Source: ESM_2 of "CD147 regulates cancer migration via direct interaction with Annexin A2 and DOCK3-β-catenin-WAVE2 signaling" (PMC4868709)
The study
The authors use human liver and lung cancer cell lines to ask how the membrane protein CD147, its partner Annexin A2 and the guanine nucleotide exchange factor DOCK3 affect cell movement. They silence single genes with siRNA and follow motility and cell shape.

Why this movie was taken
It is one of a pair of live recordings of A549 lung cancer cells transfected with either control siRNA (siCtrl) or siRNA against DOCK3 (siDOCK3). From file order this one is probably siCtrl, but no label confirms it. Cells sat on fibronectin-coated dishes. Single-panel greyscale DIC, with no fluorescent marker. The methods give one image every 2 min; 21 frames would cover about 40 min if none were dropped. No clock or scale bar is visible. The authors measured cell area change between 0 and 2 min as lamellipodial extension.

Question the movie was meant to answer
How do the cell edges, including any lamellipodia, behave over time, and does this depend on DOCK3?

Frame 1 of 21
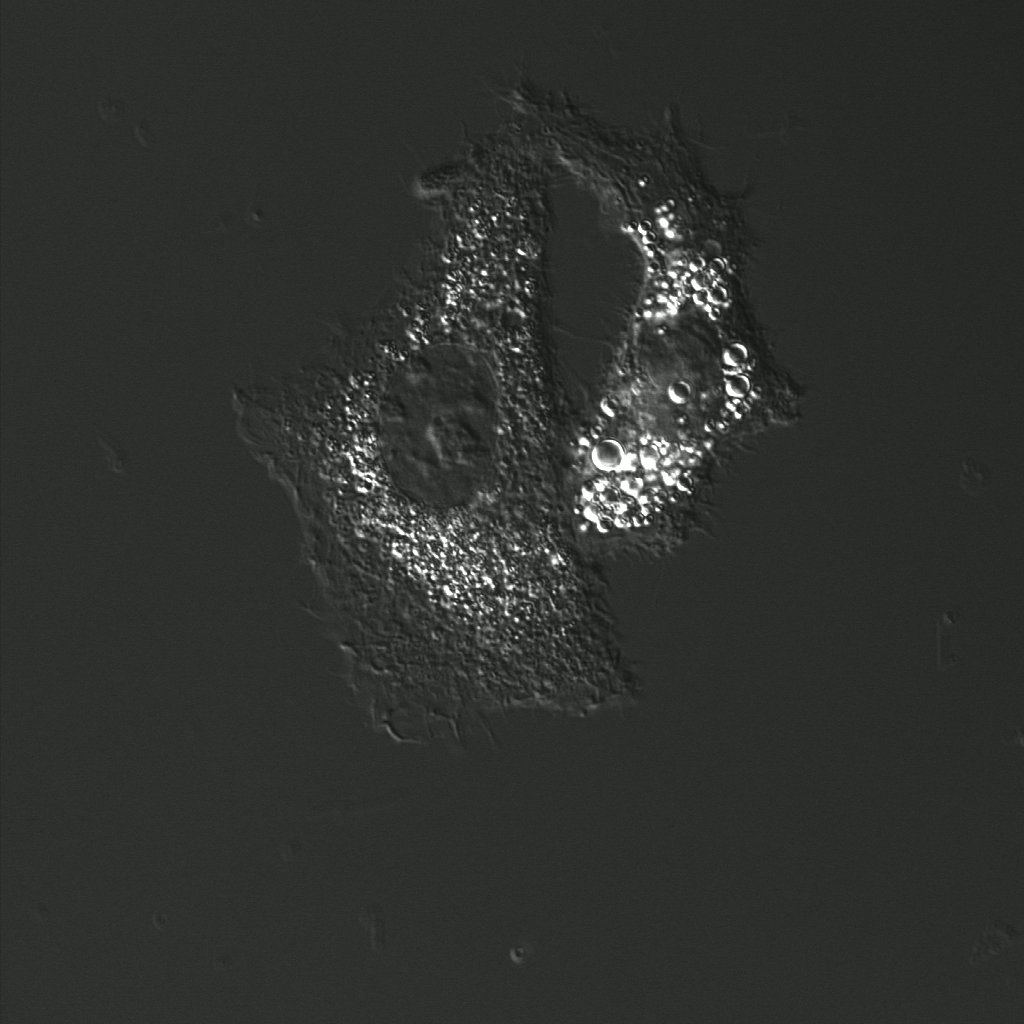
Two A549 lung cancer cells are spread on fibronectin, held down through integrin adhesions, and their thin margins are where movement would be generated. In migrating cells generally, Rac1 drives WAVE and Arp2/3 to build branched actin that pushes out lamellipodia, while Rho-driven myosin contraction pulls edges in. DOCK3 is known to activate Rac1, so silencing it tests how much edge extension depends on that input; whether these cells are controls is unconfirmed.

The larger cell is well flattened, with an oval nucleus, visible nucleolar structure and a granule-filled centre that gives way to a thin, organelle-poor lamella at the end beyond the nucleus. A small thickened fold on its margin near the upper contact may be a ruffle. The smaller cell is more compact and packed with highly refractile spheres around its nucleus, probably lipid droplets, though some could be vacuoles or lamellar bodies, which A549 cells can make. The cells meet at both ends around a bare gap crossed by fine strands, and the smaller cell's concave border there suggests tension between anchored points. Short spikes fringe both outer margins; they could be filopodia or retraction fibres, and one still frame cannot say which edges are advancing.

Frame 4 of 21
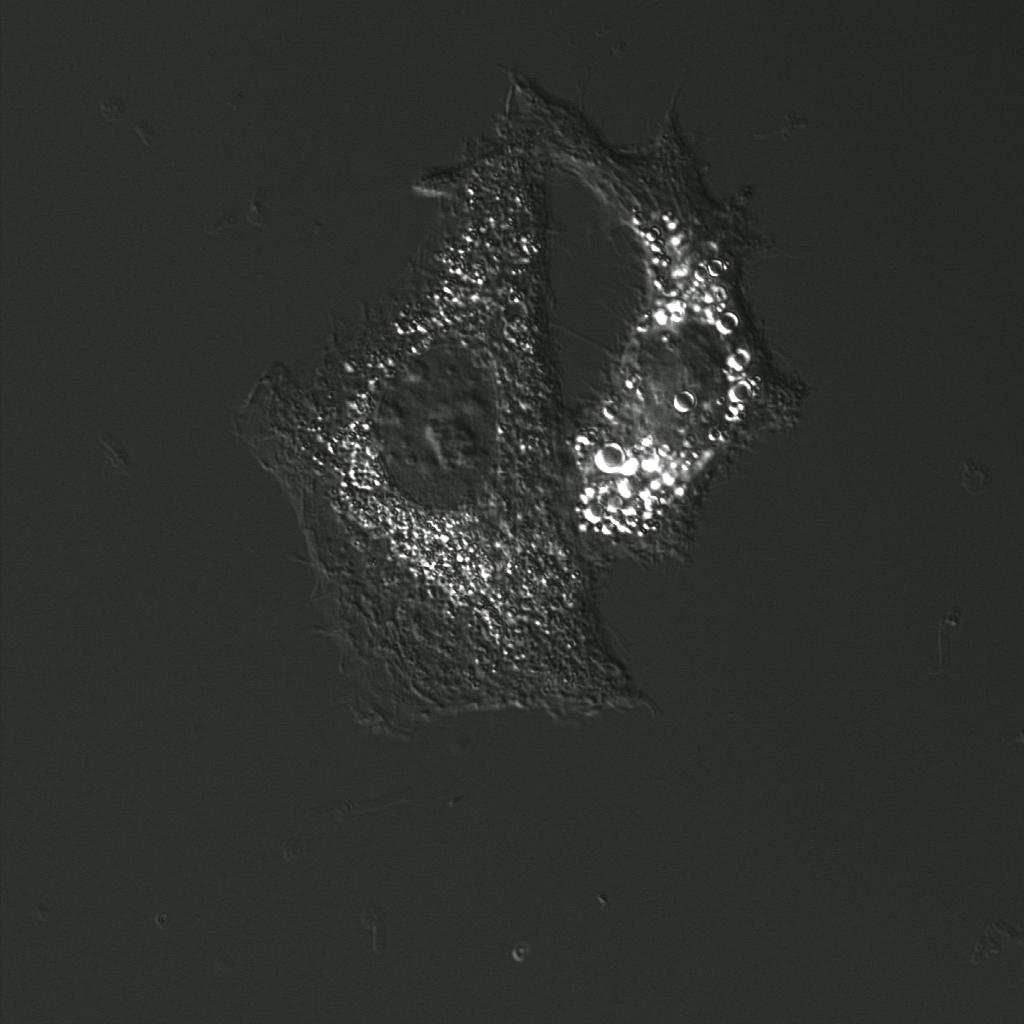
Over roughly 6 minutes, if no images were dropped, both A549 cells remodel their edges without moving off, but the smaller cell's contents begin to shift inside it. Its nucleus, the sphere over it and the spheres of the upper arm slide together away from the upper contact, by about a twentieth of the larger nucleus's length, while its lower margin holds. A push from a contracting arm could explain this shared movement more simply than separate transport of each organelle, though motors pulling on the nucleus remain possible. The arm's outer margin deepens into concave arcs between pointed corners; one arc was there at the start, and the ragged stretch toward the upper contact has now formed another, which supports tension between held adhesions. Fine parallel striations along the arm become clearer, possibly actomyosin bundles, although DIC cannot identify them.

The larger cell's nucleus stays in place. Its far outer corner withdraws a folded flap within about 2 minutes, leaving spikes, while the corner beside the smaller cell splays and sharpens again. Its side corner ruffles into a thin rounded veil, then flattens into an angular flap that reaches no farther out. The fold near the upper contact persists, so it is not a brief ruffle.

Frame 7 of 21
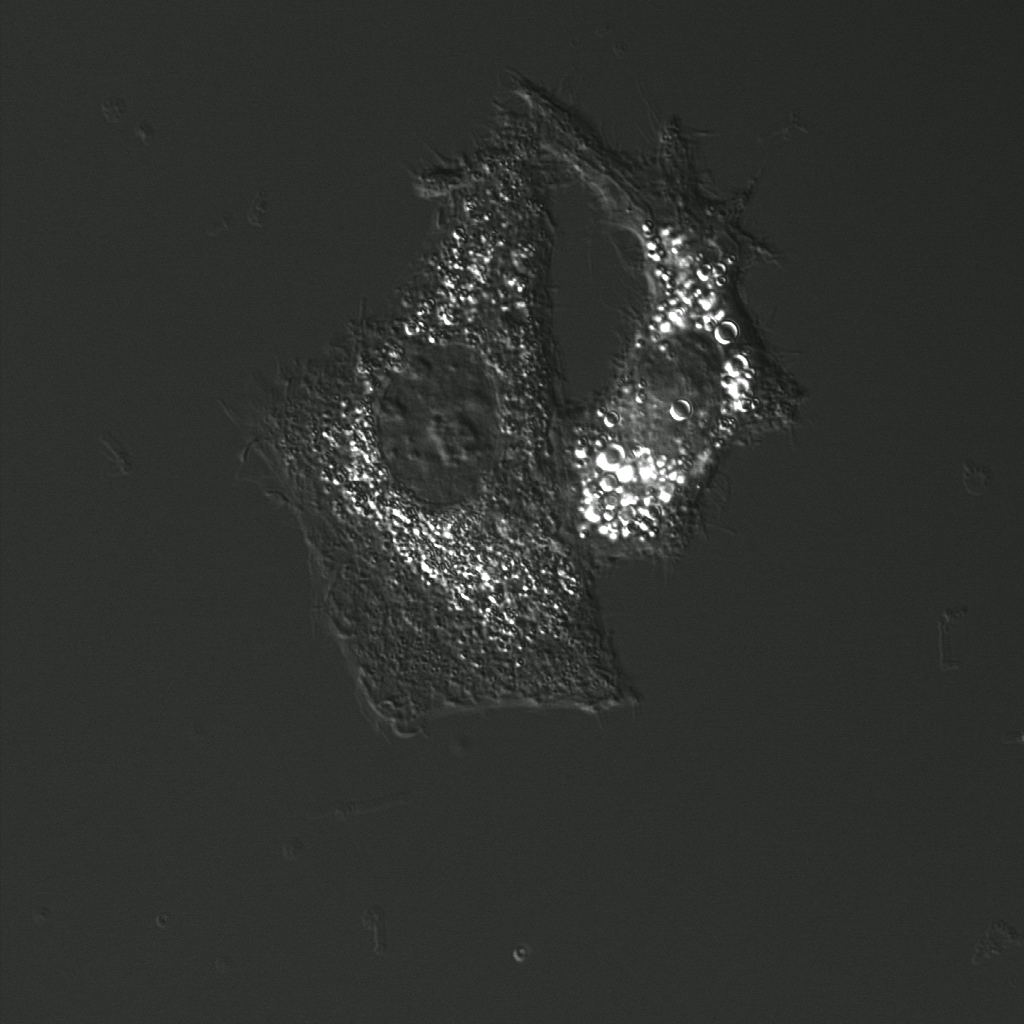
Both A549 cells keep reworking their margins without moving off: over about 6 more minutes there is no sustained lamellipodial advance, and the larger cell's nucleus stays put. The larger cell's side flap becomes a ragged fringe with fine lines beyond it. If it was a lamellipodium, it was short-lived; membrane withdrawing from adhesions and leaving retraction fibres is the likelier reading, though fresh filopodia cannot be excluded. This cell's far lamella now has smoother edges between its corners, which could reflect tension carried along peripheral actin.

The smaller cell's nucleus slides a little farther from the upper contact, about as far as in the previous 6 minutes, and the arm's spheres travel with it while the largest persist. This again fits bulk displacement of the cell's contents. Its upper corners have become thicker, spiky projections with long, thin extensions. They may combine held adhesions, retraction fibres and local actin-driven growth, so contraction alone no longer explains that border. The fold near the upper contact broadens into a rough ridge, suggesting ongoing membrane and actin remodelling there.

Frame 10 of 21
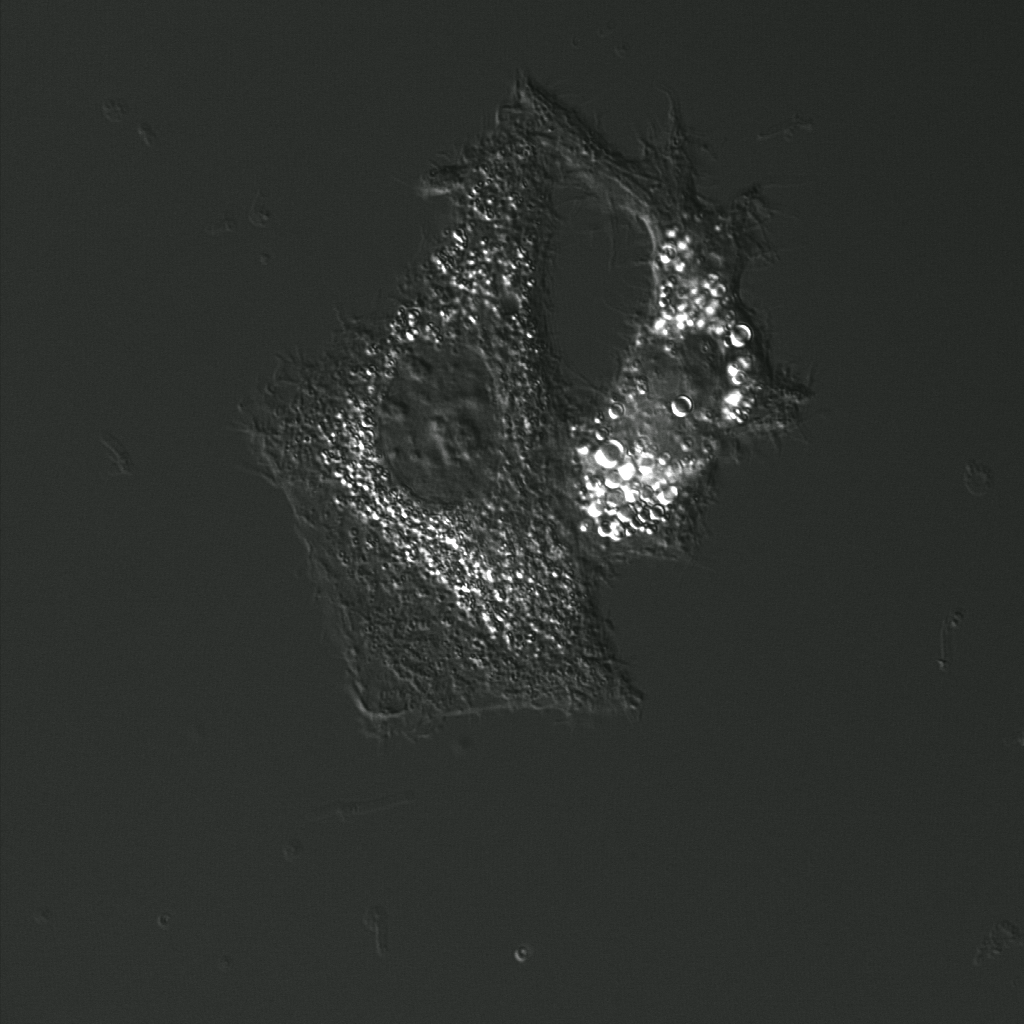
Both A549 cells still cycle their edges in place, and the larger cell now shows how brief that activity can be. At the corner beside the smaller cell, its far lamella raises a small rounded flap and loses it again within about 4 minutes, leaving a thin, blunt margin. Actin-driven ruffling followed by collapse or withdrawal would explain this: membrane is pushed out, but probably not secured by lasting adhesions. Its side corner, which I described as withdrawing, forms a thin flap with a ridged rim and then frays again into fine spikes, so that site alternates between protrusion and retraction.

The smaller cell's inner border bows away from its neighbour, widening the gap, while fine strands remain across it. That favours retraction fibres, with tension along the arm between held ends. Its outer spiky corners persist and the margins between them hollow further. The smaller cell's nucleus now pauses, yet spheres keep leaving the outer part of the arm and gather nearer the nucleus; only a large sphere beside the nucleus moves outward. Sphere movement and nuclear movement can therefore come apart, so local narrowing of the arm or motor transport must also act.

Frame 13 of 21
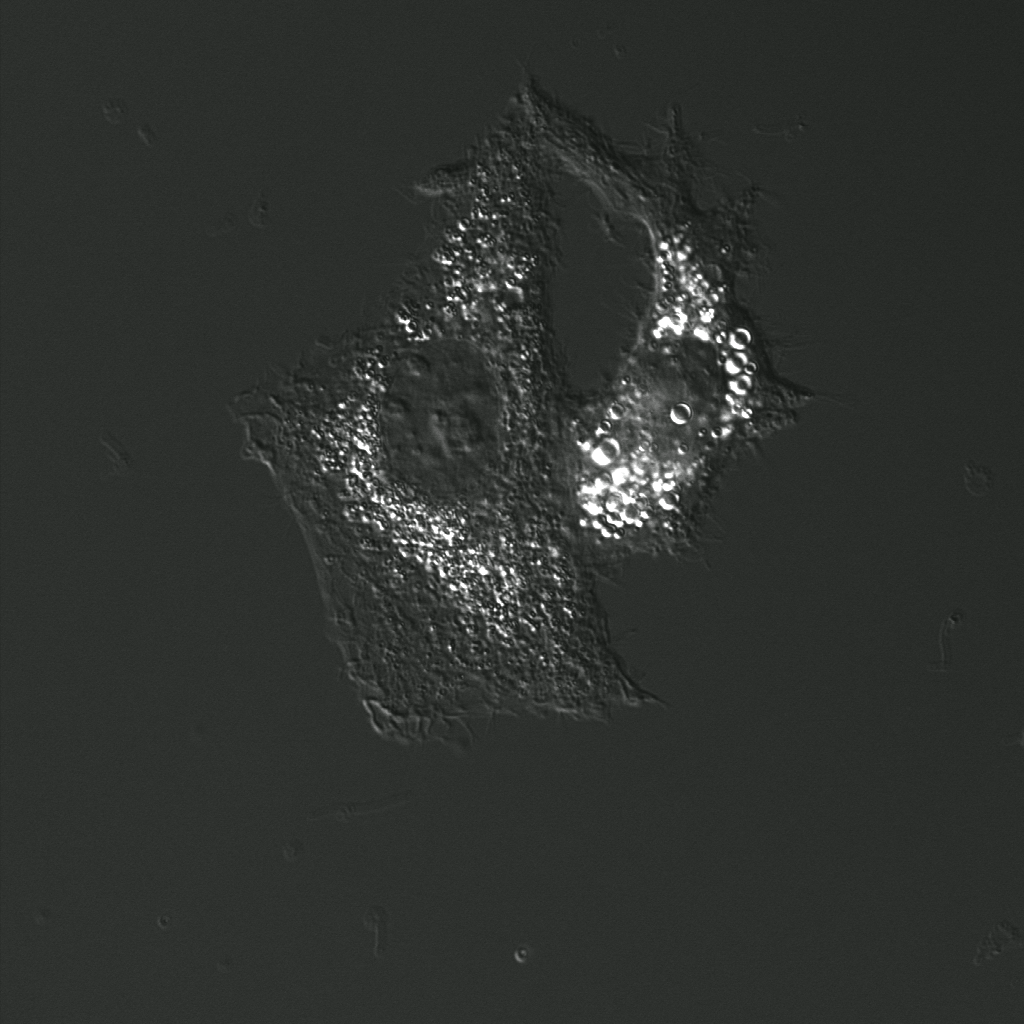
The larger cell now restarts protrusion along its far lamella, although neither cell moves off. The smooth far outer corner breaks into irregular lobes within about 2 minutes and stays ragged, so its quiet state was temporary. Local actin assembly, possibly Rac1-driven, is a plausible cause. The corner beside the smaller cell rounds into a flap, then narrows to a longer point, while the side margin becomes a smooth concave arc running up to a hooked side corner. Extension and tension are thus probably acting on different stretches of one cell's edge.

The smaller cell's outer projection sharpens to a point with a thin fibre beyond it, consistent with pulling against a held adhesion. A small tuft also appears in the gap beside its arm; it could be a new protrusion or gathered membrane on the strands. Large spheres line up beside its nucleus, where rearrangement or a focus shift could mimic fusion. The arm's sphere group narrows and its nucleus creeps slightly farther from the upper contact, again as if the arm were pressing contents toward the cell base.

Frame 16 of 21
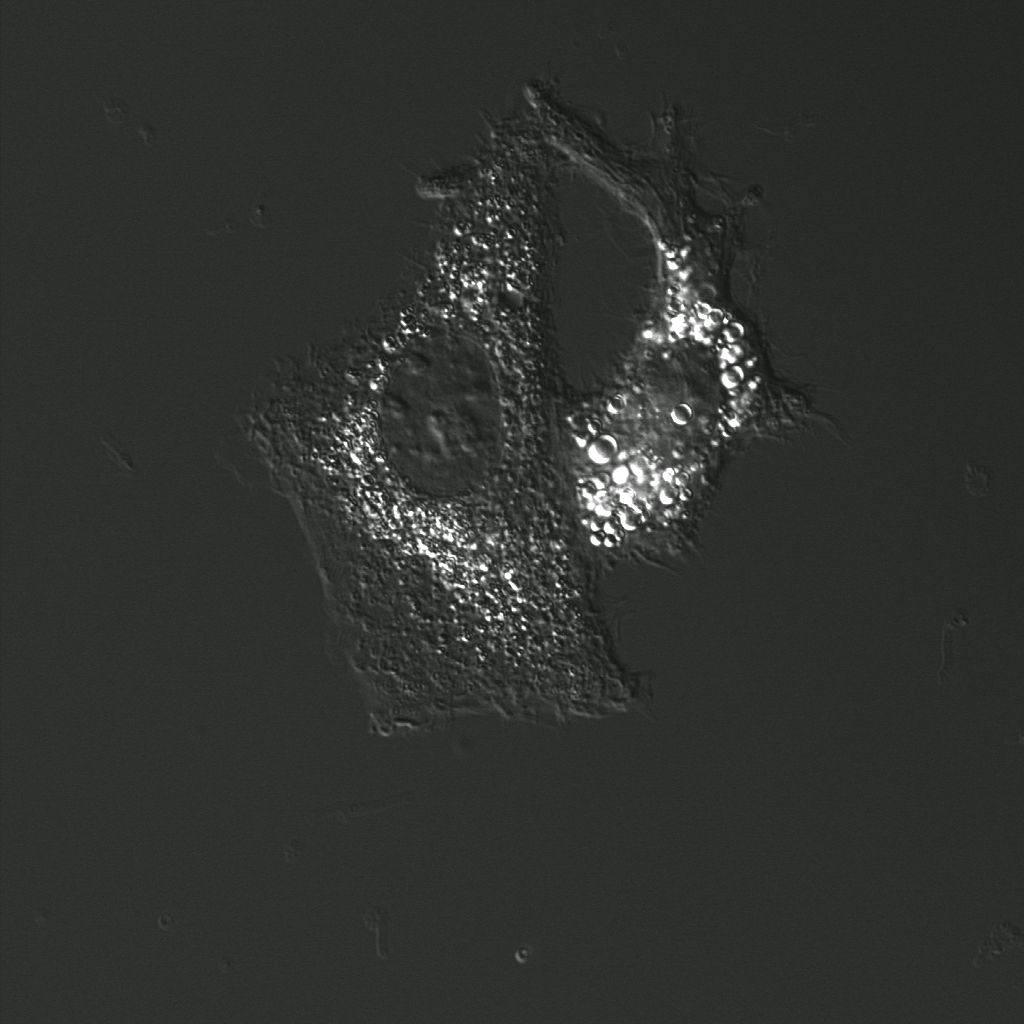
The smaller cell's upper arm is probably contracting and squeezing its contents toward the nucleus. Over about 6 minutes its outer margin hollows further, its neck narrows to a thin file of spheres, and the rest crowd into a band over the nucleus that joins the side column. This supports passive displacement with the arm, though motor transport could contribute. The large spheres remain separate, so the earlier alignment was rearrangement, not fusion. The side projection loses its sharp point and trails a curved fibre, suggesting that its pull has relaxed or its adhesion partly released. The tuft in the gap has gone while fine strands remain, so it did not become a lasting protrusion.

The larger cell's restarted protrusion also fails to last: its long corner point breaks into ragged lobes, then draws back blunt, and its hooked side corner becomes a frayed fringe. The tip at the upper contact rounds into a knob, perhaps by ruffling or recoil. Neither nucleus shifts appreciably, so this edge turnover still produces no net migration.

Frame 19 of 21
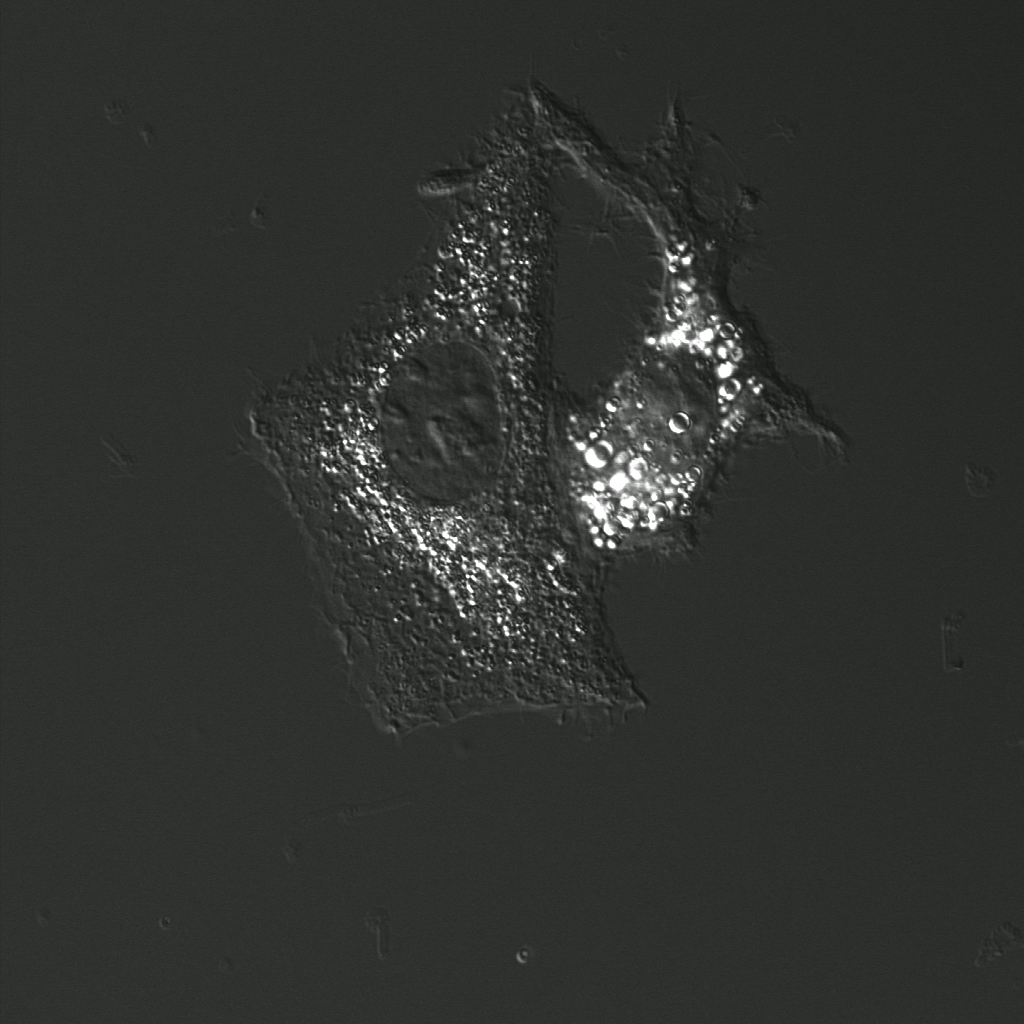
The smaller cell has re-extended its side projection: over about 6 minutes, if no images were dropped, the blunt projection lengthens into a taper that ends close to where its curved fibre had ended. The fibre therefore probably stayed attached and served as a track for membrane to advance along, so my suggestion of adhesion release now looks less likely; in dividing cells, daughters are known to respread along retraction fibres (PMC7614879). New fibres also fan out on the way, one reaching beyond the old tip, so fresh filopodial growth may contribute. A few spheres enter the projection's base. The neck does not refill: its spheres stay in a thin file, while the nucleus and the band of spheres above it slide farther from the upper contact. The inward squeezing is thus continuing, not relaxing.

The larger cell's side corner curls into a small lobed flap, then loses it within about 2 minutes and ends as a blunt ridge with fine spikes. Its corner beside the smaller cell also passes through a lobed stage before sharpening, and the far margin between corners becomes a smoother concave arc. Tension between retained adhesions probably dominates there again. Its nucleus stays nearly in place, so local extension still does not become migration.

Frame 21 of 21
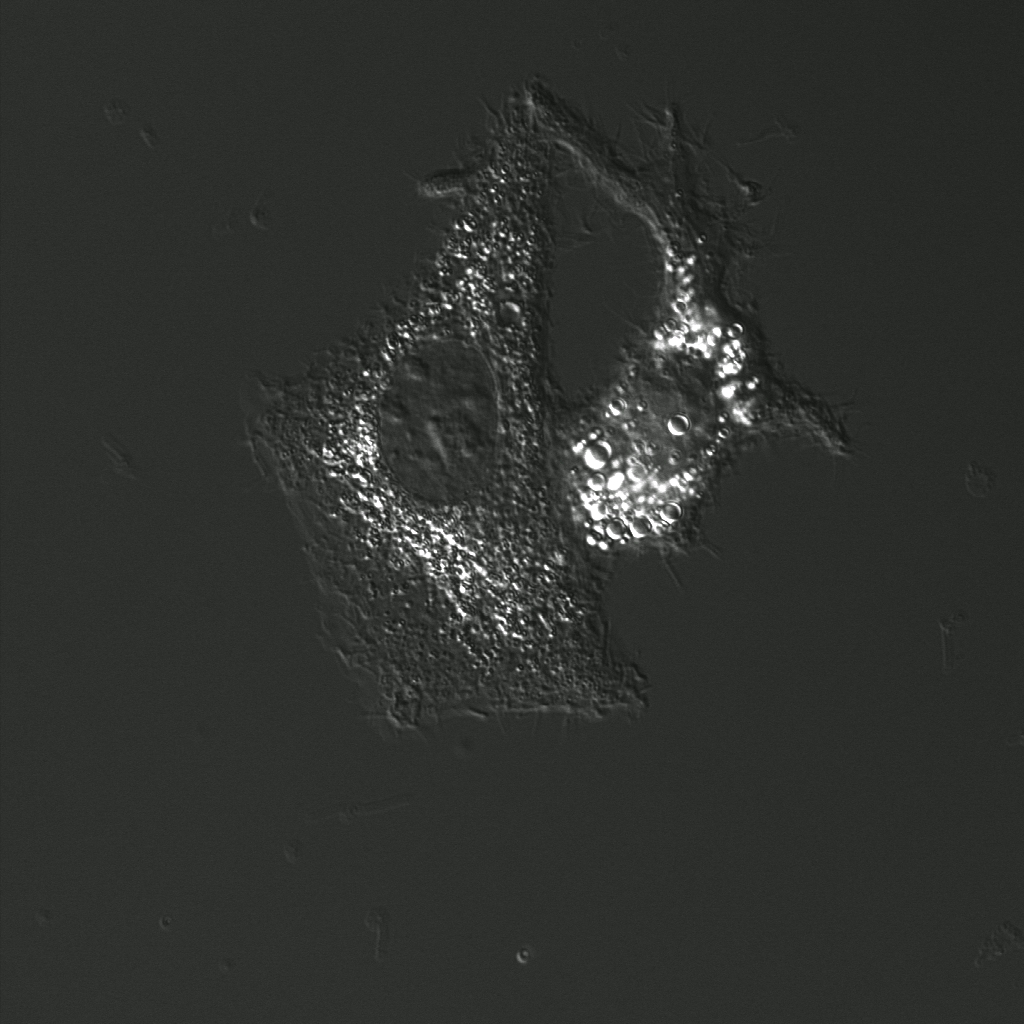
The larger cell re-enters a ruffling phase over about 4 minutes, so the smooth, apparently tense state of its far lamella was again temporary. Its far outer corner rounds into a lobe and then a small knot of folds, the corner beside the smaller cell goes from a sharp point to a blunt, rumpled end, and the concave margin between them straightens. Local actin assembly briefly outpacing contraction would explain this. Its side corner raises a ridge with long spikes, then draws back slightly, leaving a thin veil, more like withdrawal.

The smaller cell keeps its side projection, which thickens and ends in short spikes, while spheres gather at its base. Straight spikes stand out from its lower margin; they could be retraction fibres or new filopodia. Its nucleus pauses again.

Throughout the movie, neither cell polarises or travels as a whole, although the smaller cell's nucleus has slid about a fifth of the larger nucleus's length away from its narrowing arm. Rac1-driven assembly is plausibly active but poorly stabilised. Whether DOCK3 supplies that drive cannot be judged from two cells of unconfirmed condition.

